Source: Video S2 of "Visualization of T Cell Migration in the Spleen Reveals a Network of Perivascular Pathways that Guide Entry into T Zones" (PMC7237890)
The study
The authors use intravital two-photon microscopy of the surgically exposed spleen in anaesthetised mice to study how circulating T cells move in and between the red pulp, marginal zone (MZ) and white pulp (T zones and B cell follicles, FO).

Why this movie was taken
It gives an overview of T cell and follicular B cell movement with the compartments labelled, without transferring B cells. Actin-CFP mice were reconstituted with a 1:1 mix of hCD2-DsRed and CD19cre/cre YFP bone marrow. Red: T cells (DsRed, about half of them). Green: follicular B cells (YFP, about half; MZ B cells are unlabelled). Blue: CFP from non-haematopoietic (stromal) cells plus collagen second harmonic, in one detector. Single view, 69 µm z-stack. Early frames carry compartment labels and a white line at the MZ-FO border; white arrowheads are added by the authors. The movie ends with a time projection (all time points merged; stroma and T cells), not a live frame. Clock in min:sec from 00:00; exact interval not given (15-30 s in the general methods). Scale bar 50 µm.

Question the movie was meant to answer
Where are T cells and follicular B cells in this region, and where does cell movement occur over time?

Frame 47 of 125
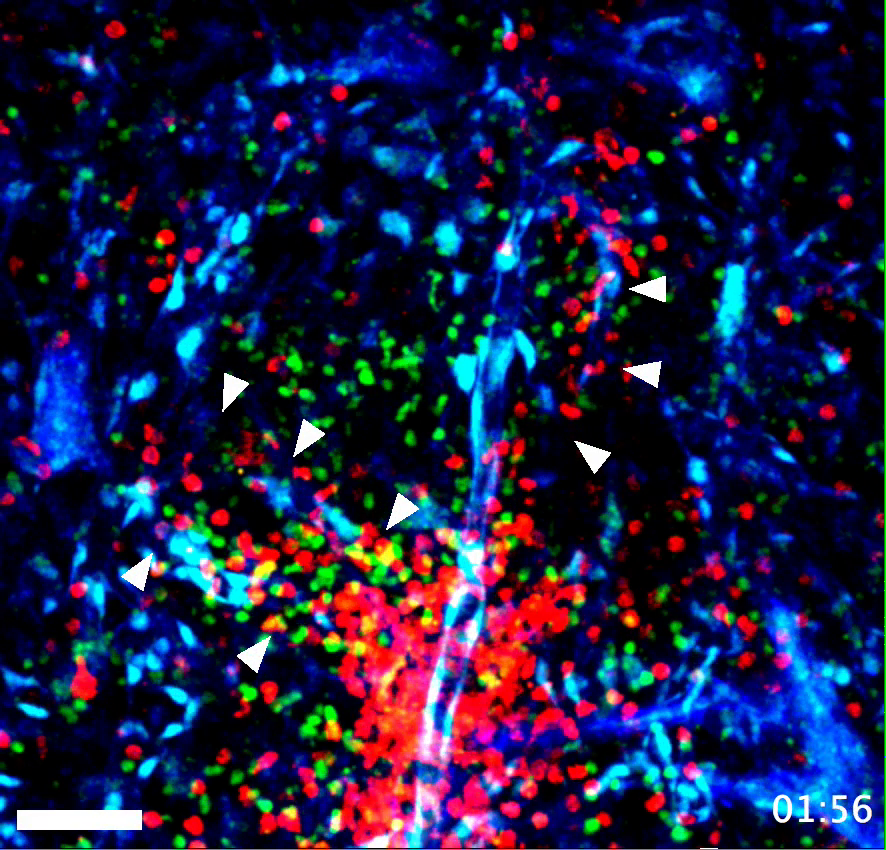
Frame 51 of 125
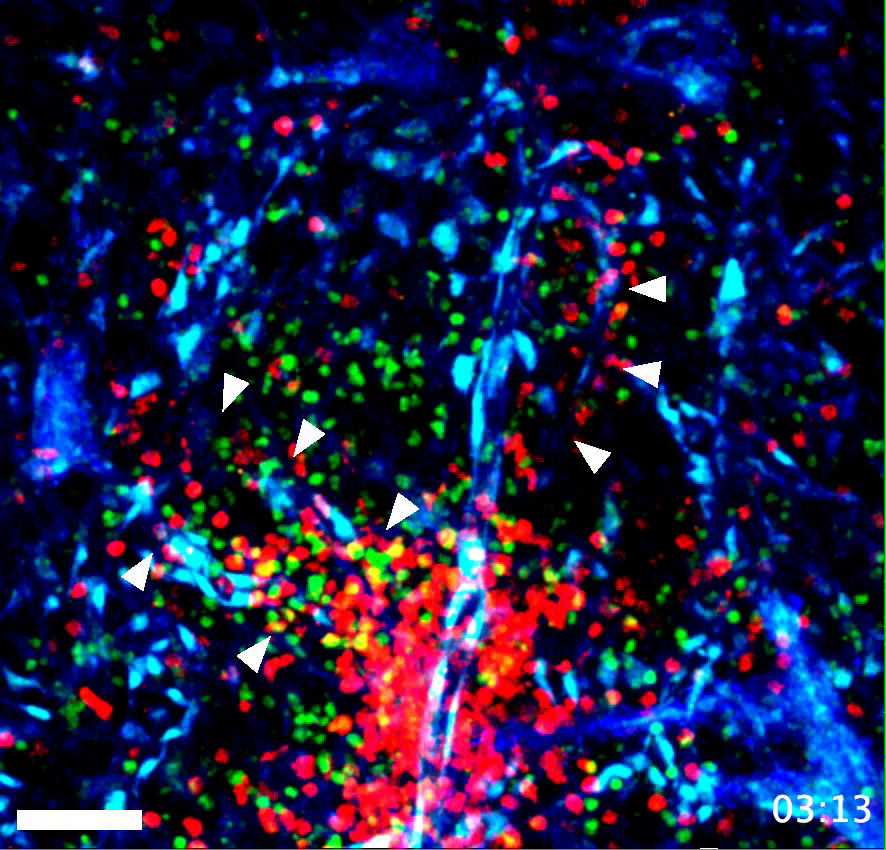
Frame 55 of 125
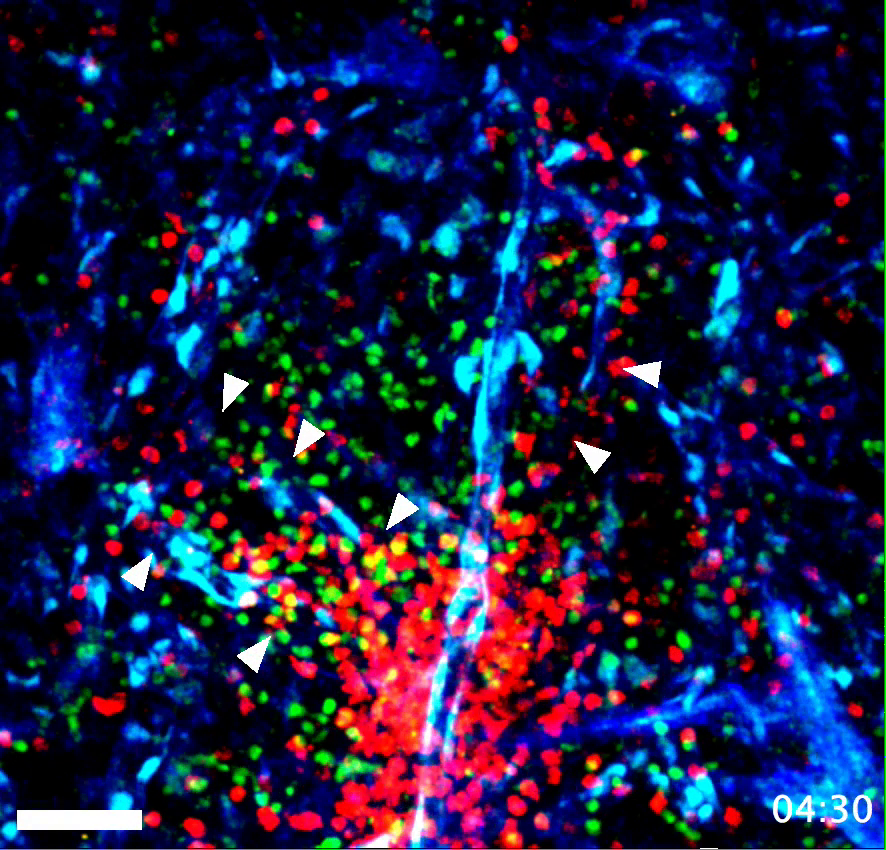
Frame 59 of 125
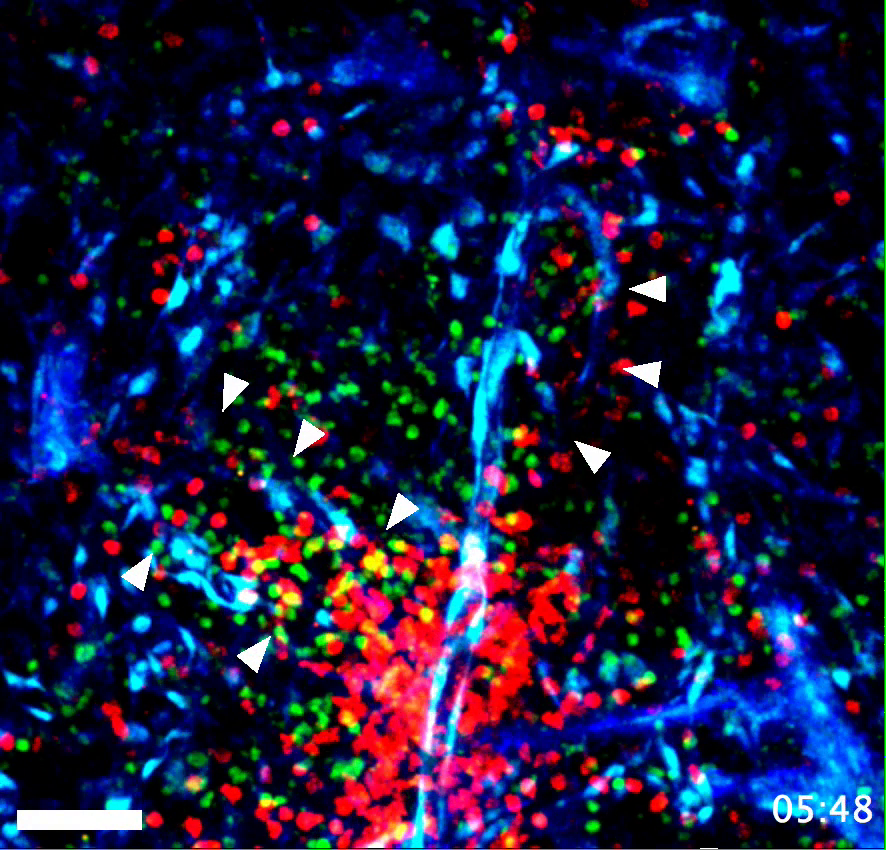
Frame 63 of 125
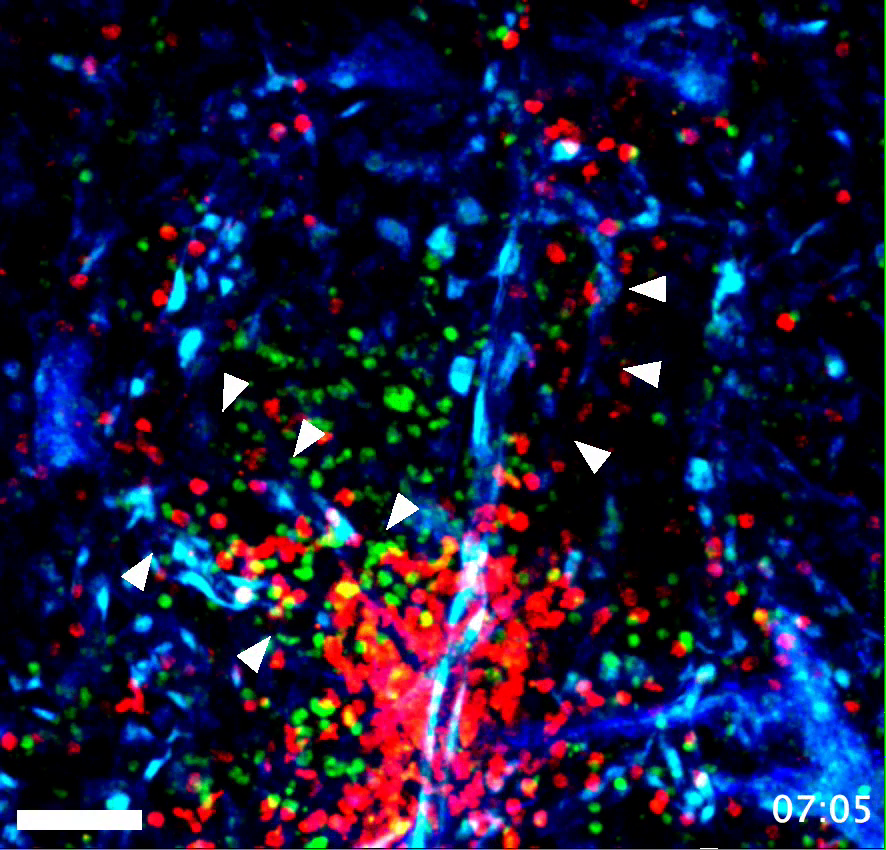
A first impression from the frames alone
Successive T cells cross the bend outward, away from the T zone. Two T cells moved one after the other along the bend to the arteriole junction and into the outer tissue (to about 05:10 and 09:00). A third followed the bend but ended on the arteriole. If the corridor is viewed as an entry route, outward passage suggests it also serves exit, or that cells search both ways without a fixed direction. Egress from splenic white pulp is poorly understood. The sample is only two or three cells.

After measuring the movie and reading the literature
A few T cells go against the traffic
In one movie of a mouse spleen three T cells in turn crawled along a stromal bend away from the T cell zone, two of them only a few microns past it before being lost and one stopping on the vessel, while a fourth came inward; the paper already counts a minority of cells moving away.

What cannot be tested comes first. The movie is a flat projection, so contact with the bend is unproven, and none of the three cells was followed from the T zone. An exit route therefore cannot be shown here.

T cells enter the white pulp of the mouse spleen by crawling along stroma-coated vessels; how they leave is unsettled. The first reader saw T cells cross a hook-shaped bend outward and suggested exit, or search both ways.

The movement is there. A kymograph along the hook shows three streaks in turn over the bend toward the arteriole junction. The tissue hardly drifts and the three cells move at 6-9 µm/min, which fits crawling.

The details narrow the claim. Cells A and B, two of the three, pass the junction by only 7-10 µm before they are lost. A starts inside the loop, and an automatic link puts B there too. Cell C stops on the arteriole and shifts slightly back; its origin is unclear. A fourth cell, D, missed by the first reader, comes inward through the same junction and is the longest and straightest. So three of four followed cells went outward and one inward.

Unseeded counting does not support an outward bias. One linker gives four outward and four inward along the whole hook. A second, with crossing gates, finds A in three of three settings and B in two of three, but not the outward run of C at the hook-to-junction gate, and it also scores two outward crossings at a control gate in one setting. Against my ordinary reading, three of three outward runs is more than an 18-25% minority predicts, but the place was chosen after seeing them.

The same kind of mixture is present in two of the other movies: 11 toward and 3 away in a Video S4 region, 41 and 7 in Video S7, where the authors draw away tracks themselves.

The paper holds the general result. Over 82% of track cells move toward the T zone; the away minority is plotted in Figs 5E and 6B, and Fig 7C agrees. Fig S2E-F shows single cells leaving and an egress fraction of 2.4 ± 1.3%. The Discussion says exit routes were not found. Fig S1E shows tracks running above follicles, which keeps the depth rival open. This field is Fig 1D-E, without directions.

I read these as single cells moving against the main direction or searching at a branch (about 75%). What remains new is only a local detail, so the score is low.

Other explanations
1. Egress, with the hook as an exit: about 6%. For: A and B cross the approximate MZ-FO line outward; 3 of 4 runs are outward. Against: 0 of 3 followed from the T zone; 2 of 3 lost within 10 µm; C stops; D enters. Needed tests: 3D tracks, longer tracks, resident versus new cells, S1P receptor block; none can be run on this file.

2. Projection, with cells above or below the bend: about 12%. For: 69 µm projection; Fig S1E shows T cell tracks passing above, not through, follicles, so overlap in depth is plausible. Against: three cells follow the same curved line in turn.

3. Entry by another limb, cells reaching the arteriole over the bend and going down it: about 15%, overlapping with the best explanation. For: C ends on the arteriole, D goes down it. Against: A and B (2 of 3) do not turn down while visible.

4. Passive flow or drift: below 3%. Steps are small and steady and the stroma is stable.

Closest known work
PMC7237890 (source, opened): nearest. Same field; counts away-moving track cells and rare egress. Differs: no directions given for this hook.
PMC13721799 (opened by keyword): 3-photon imaging of splenic white pulp; collagen/stroma guides directed T cells; no outward passage in the passages read.
PMC9715433 (abstract only): perivascular crawling at lymph node HEVs, another organ.
Mitchell 1973 (only as cited in the source; not opened): two-way traffic through bridging channels.
What is left as new: only the local detail that three endogenous cells took the same bend outward within about 11 minutes.

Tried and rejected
Drift, repeats and splicing: not the cause. First linker fragments in crowded areas. A second linker with gap closing and crossing gates was run to get an unbiased direction count; it changed with settings, missed the outward run of C at the hook-to-junction gate, and scored 2 outward at a control gate in one setting, so it is not used as evidence of bias. The toward/away count on S4 and S7 gave the expected inward majority. Depth cannot be recovered from the projection. Literature searches found no live-imaging report of naive T cell exit from white pulp, within open titles and abstracts only.

